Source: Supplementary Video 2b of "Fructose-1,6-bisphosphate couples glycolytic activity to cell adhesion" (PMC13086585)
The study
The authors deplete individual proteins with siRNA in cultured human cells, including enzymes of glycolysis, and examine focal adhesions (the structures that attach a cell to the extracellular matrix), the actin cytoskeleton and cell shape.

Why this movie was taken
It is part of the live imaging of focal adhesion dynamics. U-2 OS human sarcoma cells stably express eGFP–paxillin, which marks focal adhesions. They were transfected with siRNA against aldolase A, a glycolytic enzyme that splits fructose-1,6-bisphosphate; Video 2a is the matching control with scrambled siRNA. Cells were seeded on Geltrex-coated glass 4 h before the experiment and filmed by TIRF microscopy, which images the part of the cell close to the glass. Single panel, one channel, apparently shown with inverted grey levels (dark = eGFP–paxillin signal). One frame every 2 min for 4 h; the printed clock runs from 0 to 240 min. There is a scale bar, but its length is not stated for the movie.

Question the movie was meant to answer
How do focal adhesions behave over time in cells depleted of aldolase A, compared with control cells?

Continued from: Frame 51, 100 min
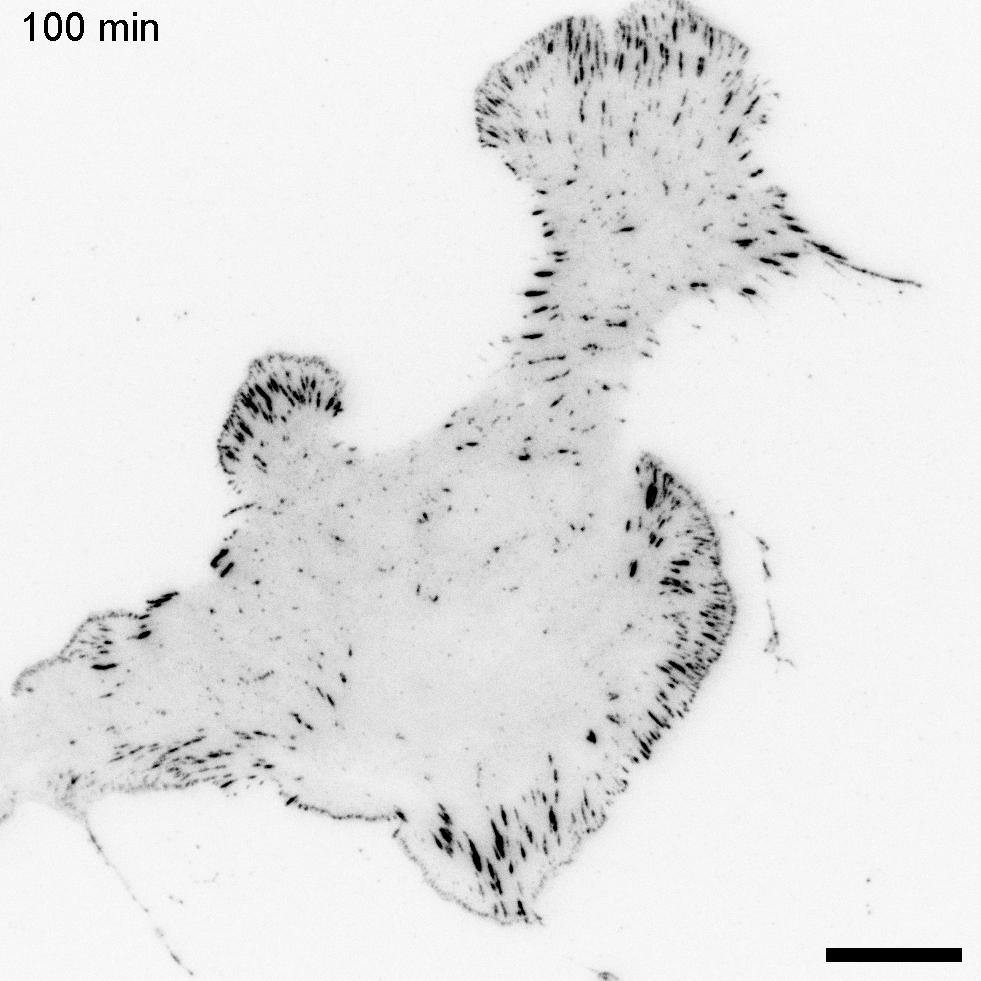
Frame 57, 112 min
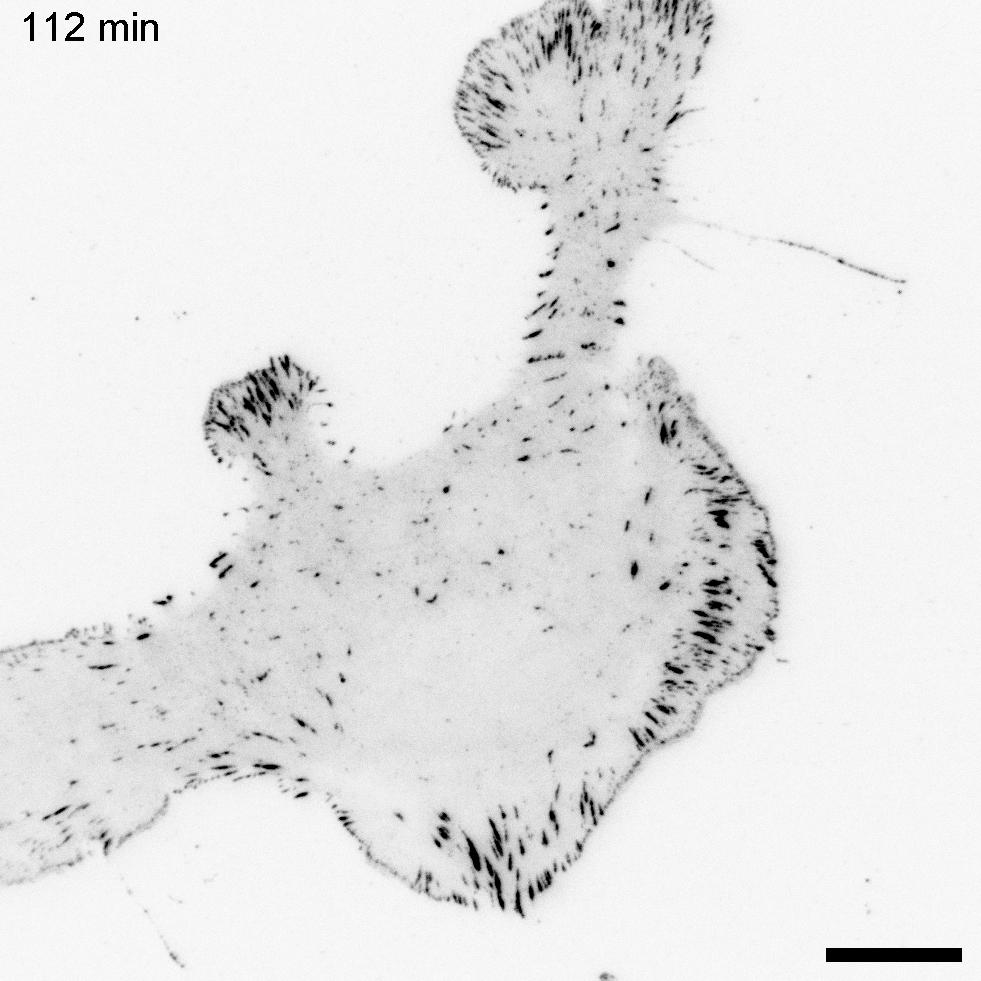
The cell is pulling itself apart into lobes as its side point finally gives way. The point's adhesions first gather into a coarse plaque at the fibre's root by about 104 min, probably sliding inward under tension, then shrink and largely vanish by 110–112 min. The point collapses into a narrow neck below the upper lobe, leaving a thin retraction fibre still fixed at its tip. Adhesions along the neck's opposite margin stay put, so release is one-sided.

The front on the former rear meets the abandoned strand of the old corner anchor at about 102–106 min and sweeps over it. Strong paxillin adhesions then line the edge there, so the cell may be reusing that matrix or the residual adhesion sites. A large plaque condenses behind this shoulder from 104 min while the one nearer the tip breaks down, and the tip extends toward the neck.

The upper lobe shifts away from the lost point, spreading its opposite flank. The lower lobe broadens further, while the small convex-side lobe loses its smooth rim and contracts onto radial adhesions.

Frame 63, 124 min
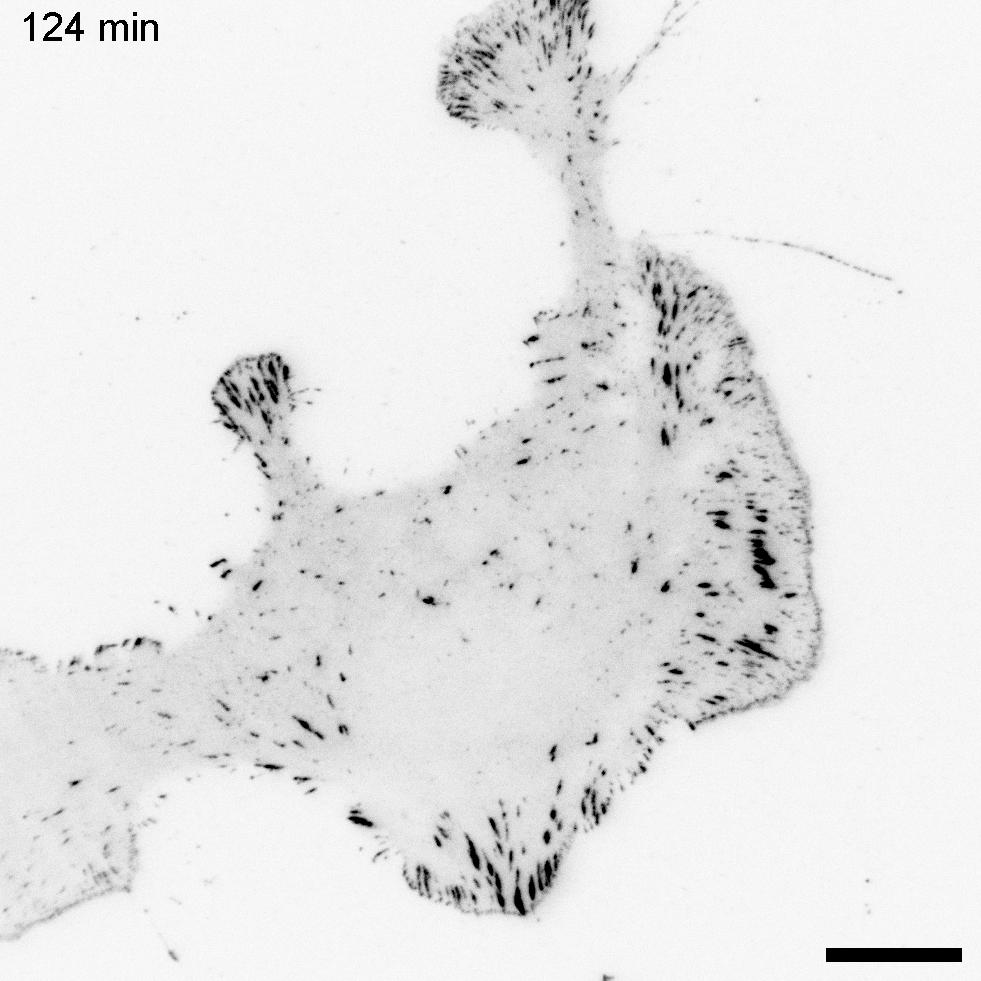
The front on the former rear is extending into the space freed by the lost side point, and it is sorting its adhesions as it goes. Its tip advances steadily beside the thinning neck, almost reaching the root of the side point's retraction fibre. Fine paxillin dots fill the new sheet, while elongated plaques strengthen along its inner flank, probably under axial actomyosin pull. At the outer shoulder, the edge adhesions where the abandoned strand was overrun coarsen by about 116–118 min. They then stay fixed as the lamellipodium passes, whereas the older radial band behind largely breaks up.

The upper lobe splits instead. Its outer arm narrows after 118 min and by 124 min is reduced to paxillin-bearing strands, probably retraction fibres, as the neck loses many adhesions. The small convex-side lobe draws into a stalk capped by coarse, converging adhesions.

At the cell base, one flank retracts around a plaque that condenses from about 118 min. The lower lobe keeps spreading, but with fewer coarse adhesions, so protrusion and maturation remain locally uncoupled.

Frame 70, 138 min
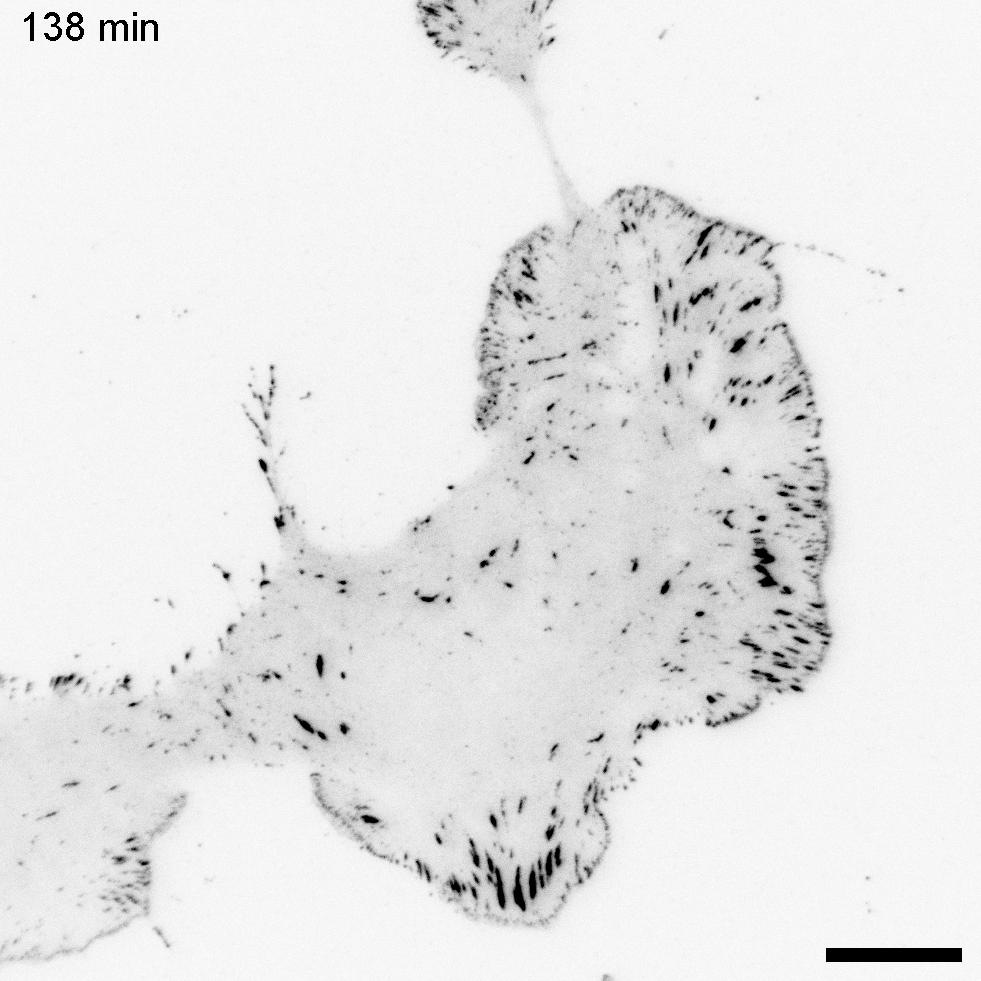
The cell is concentrating its body around the former-rear front and draining both arms on the other side. The upper lobe's neck loses its last visible adhesions and narrows to a smooth thread by 134–138 min, but the lobe stays attached to its own adhesions, so the cell is stretching, probably under opposing traction.

At the neck's base, a few aligned adhesions that outlasted the earlier withdrawal become the site of a new lamellipodium. It starts as a small rim at about 128–130 min, a second bud joins it by 132, and together they fan out with a rim of fine dots by 138, so a retracted, still-anchored margin can restart protrusion within minutes. The former-rear tip meanwhile overruns the root of the side point's retraction fibre. Its axial plaques shrink as coarse adhesions radiating toward the new edge replace them, probably following a shift in actomyosin pull.

The small convex-side lobe collapses from about 132 min into branched, paxillin-beaded strands, so its cytoplasm again leaves before its adhesions. At the cell base, lamellipodia spread past plaques that stay fixed, including the recently condensed one.

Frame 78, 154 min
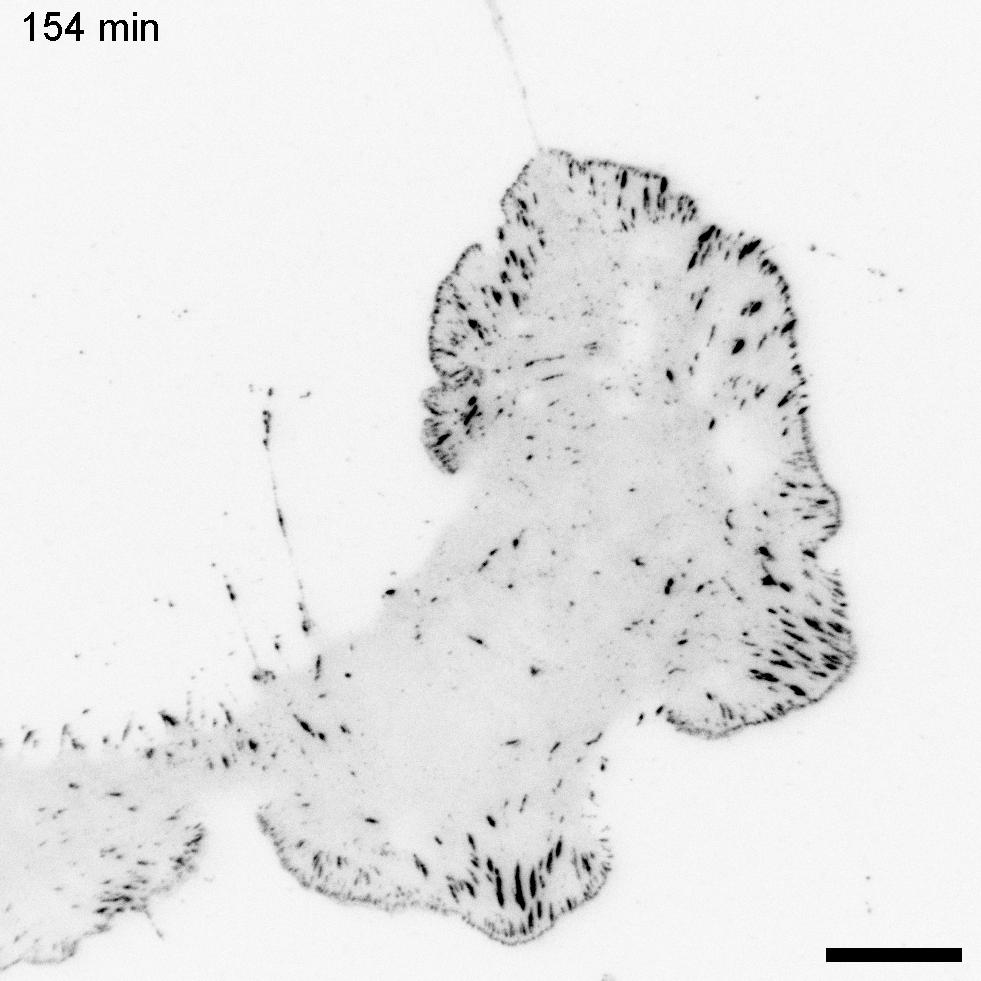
The cell is fusing its two fronts around the root of the draining neck. By 144–146 min the young fan and the former-rear tip have joined into one lamellipodium that overruns the root, and fine dots at the tip become a row of coarse radial adhesions by 152–154. In the fan, adhesions coarsen by 144 min and largely hold position as new sheet spreads beyond them. At its lower end a dense cluster builds up by 148 min, then a fresh dotted sheet bursts past it by 152, so strong adhesion and renewed protrusion alternate within minutes. Inner axial plaques fade meanwhile.

The upper lobe releases its neck-side adhesions and withdraws out of view, leaving a thin fibre; whether it is still joined to the cell cannot be seen. The old convex margin and the lower lobe's upper edge also retract, again stranding paxillin. At the base, the lamellipodium spreads sideways, while the coarse radial plaques mostly stay fixed.

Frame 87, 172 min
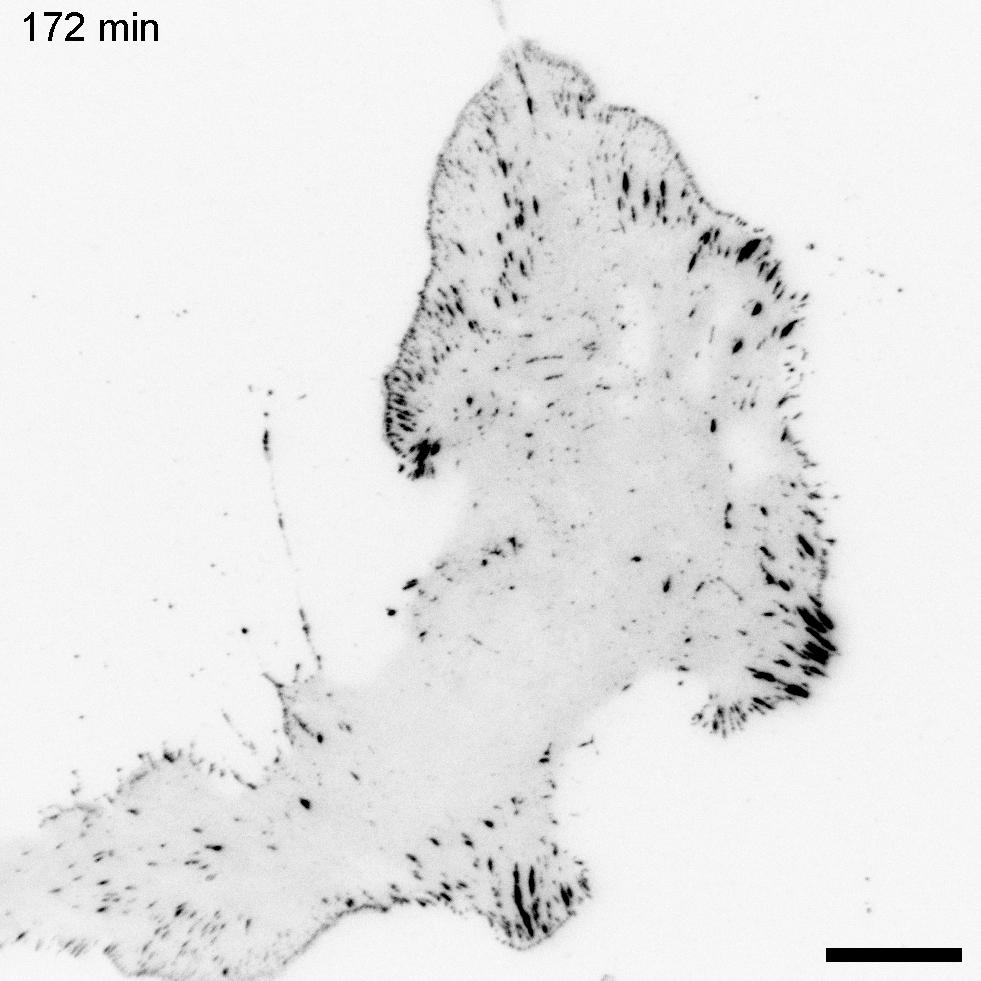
The cell is turning its upper front into one broad leading edge while its outer flank switches from protruding to holding. The notch in the young fan fills in by about 162 min, and the lamellipodium then spreads beyond the coarse radial rows, which stay fixed as fine dots appear ahead of them. The front advances up the fibre left by the upper lobe, where a plaque aligned with the fibre strengthens from about 158–164 min and is overrun by 166–168, probably because it still bears tension. The fan's lower end condenses into a dense cluster by 164 min.

On the outer flank the smooth rim turns ragged and draws back slightly, while adhesions at its lower shoulder coarsen into a dense mass by 172 min, as expected if contractility now exceeds actin assembly.

Between 160 and 164 min the lower lobe and base merge, closing the gap between them. The base then narrows around its fixed plaques. A small dotted sheet forms on the convex-side strand by 164 min but collapses by 172, so not every restarted protrusion is stabilised.

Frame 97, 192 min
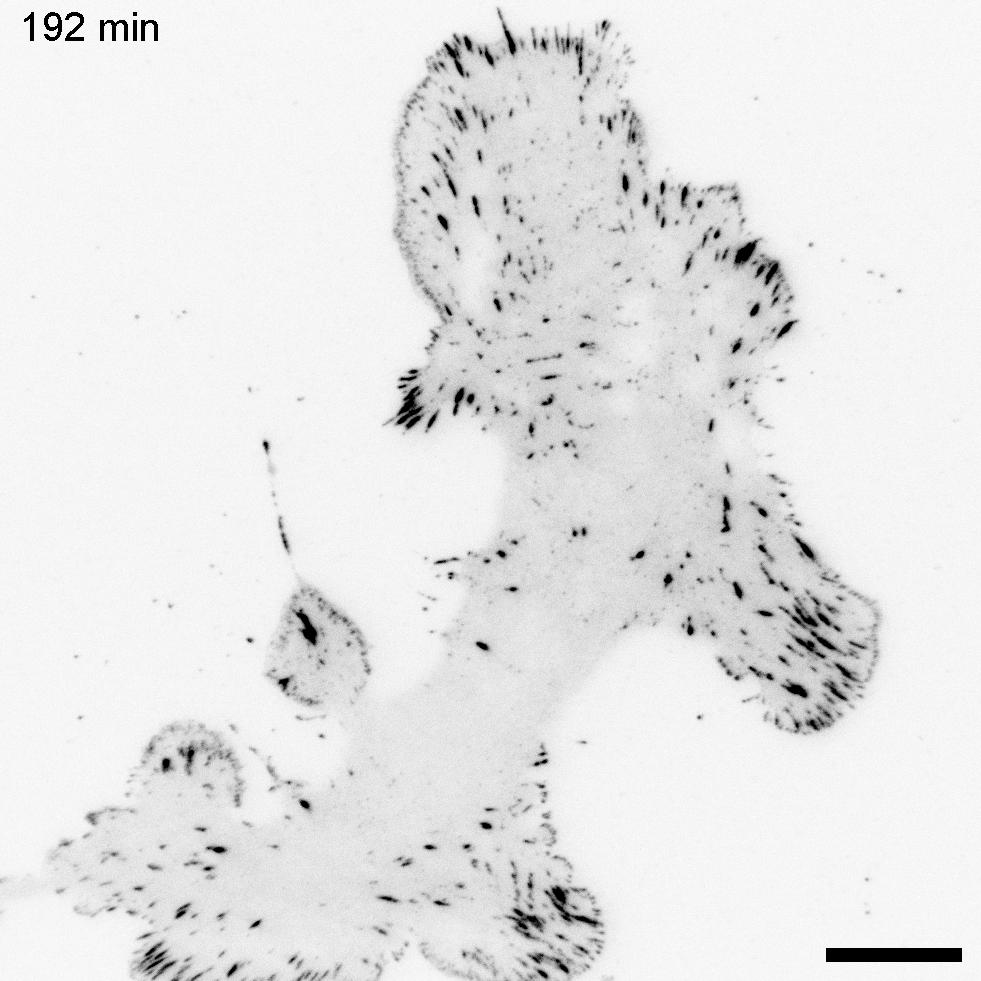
The cell is narrowing at its waist while several tense, adhesion-rich margins switch back to protrusion. On the outer flank, a lamellipodium pushes past the dense lower-shoulder mass from about 176–182 min. By 192 it forms a rounded lobe with fine rim dots, as the overrun mass breaks into separate plaques. Between shoulders that edge retracts, and the opposite waist margin also draws in, stranding paxillin outside.

The upper front climbs the upper lobe's fibre until its smooth rim gives way to a comb of radial adhesions by 192 min, probably as actin assembly slows and actomyosin load rises. The fan's lower end retracts into a spike of converging adhesions, while its upper flank bulges.

On the convex-side strand, a sheet restarts by about 182 min and now expands around a coarsening plaque, so the earlier collapse there was only a pause. A dome-shaped lobe sprouts where adhesions clustered on the lower lobe's upper edge at 178 min, while the lower lobe's far end drains to a thin cord by 190 min. At the base, long plaques finally fragment after 182 min, showing that even persistent adhesions can disassemble.

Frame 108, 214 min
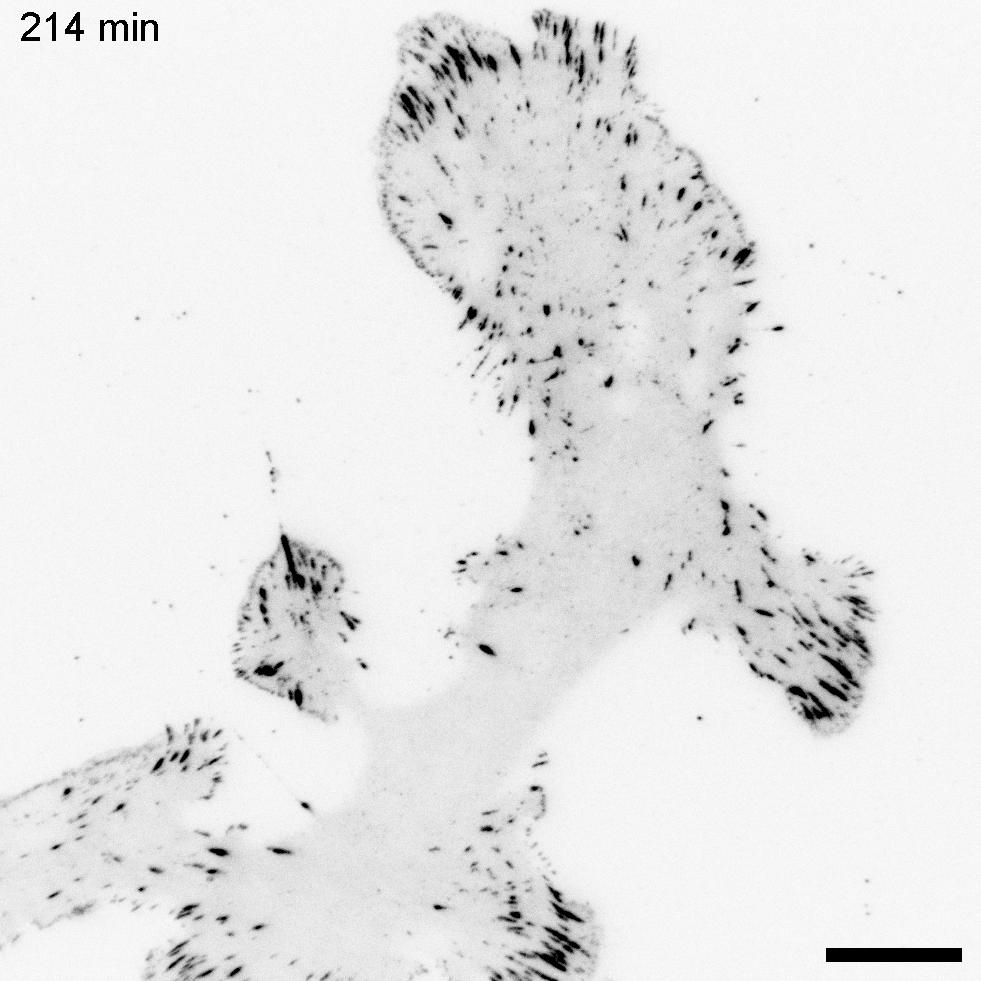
The cell is moving its grip outward in several lobes while the fan's lower spike lets go. The spike's converging adhesions break up from about 196 min and the margin retracts; by 214 only slender, separate adhesions remain, some on probable retraction fibres. Its smooth upper flank also falls back onto plaques by 204, then protrudes again by 210–214.

The convex-side sheet climbs its retraction fibre, where a long plaque thickens from about 200 min. The original central plaque meanwhile fades to little by 214, and coarse adhesions form around the rim. This suggests that load passes to new anchors as old ones disassemble, though it is not measured. The sheet's bridge to the body narrows to a thin neck.

The upper front sends out a nearly adhesion-free sheet by 200–204 min and packs it with radial adhesions by 210–214, so maturation remains fast late in the movie. The outer cleft fills with lamellipodium, but a small bud below it is transient. The lower shoulder contracts onto coarsening adhesions. On the lower lobe, the drained cord refills into a broad side arm from about 194–204 min, and the dome beside it shrinks onto its adhesions and is absorbed by 212.

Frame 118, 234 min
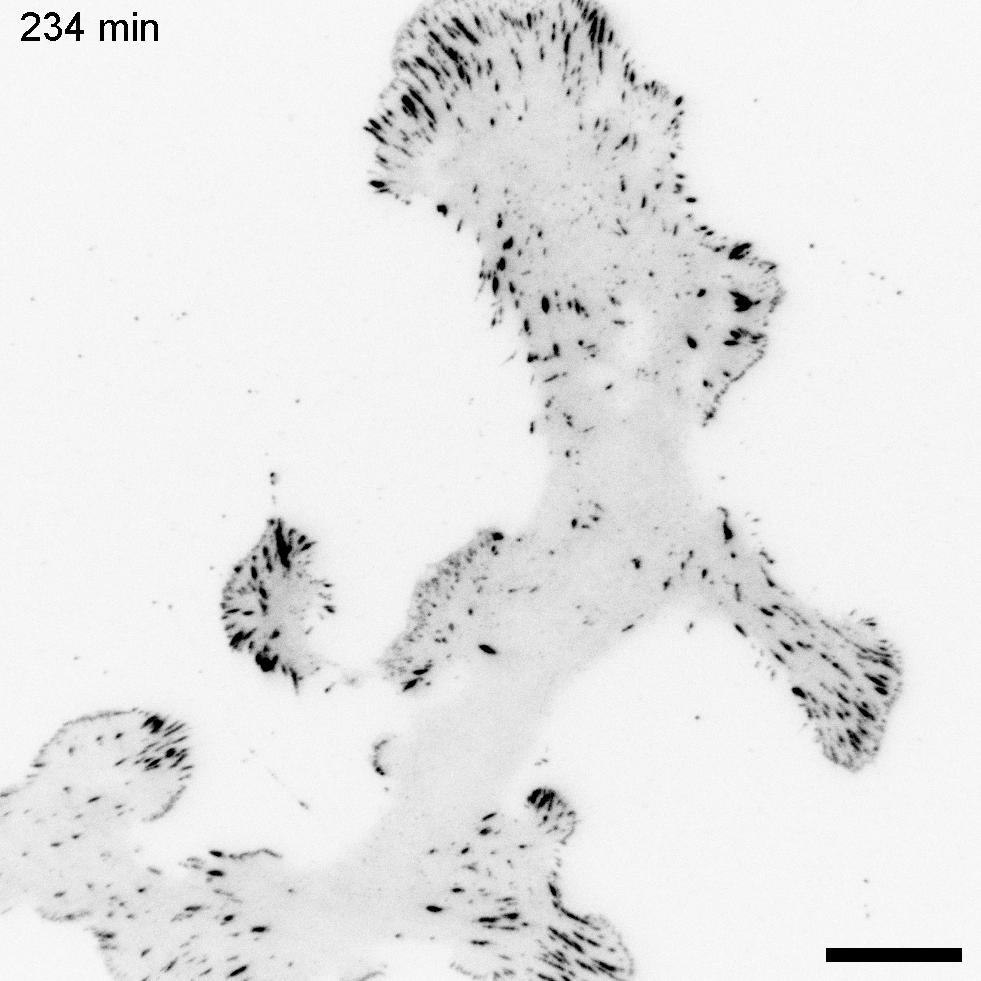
The convex-side sheet loses its visible link to the body while the waist margin facing it restarts protrusion. The sheet's narrow bridge thins through 222 min and cannot be seen from about 224 to 230 min, as its adhesions coarsen into a radial ring. A link above the TIRF layer cannot be excluded, and by 232–234 min a beaded strand appears across the gap. The detached-looking sheet still holds organised adhesions, probably with local actomyosin pulling inward.

The waist margin first falls back onto a few small adhesions. From about 224–228 min these seed a lamellipodium, which by 234 is a broad sheet packed with fine dots, while the plaque just behind it stays fixed. A small bud also starts nearby at about 230 min.

The fan's smooth flank collapses inward between about 222 and 230 min as radial adhesions crowd the upper front. The outer flank bulges around coarse plaques, while the lower shoulder lengthens as its neck narrows. The base's new bud fills with coarse adhesions by 228, so assembly and retraction both continue.

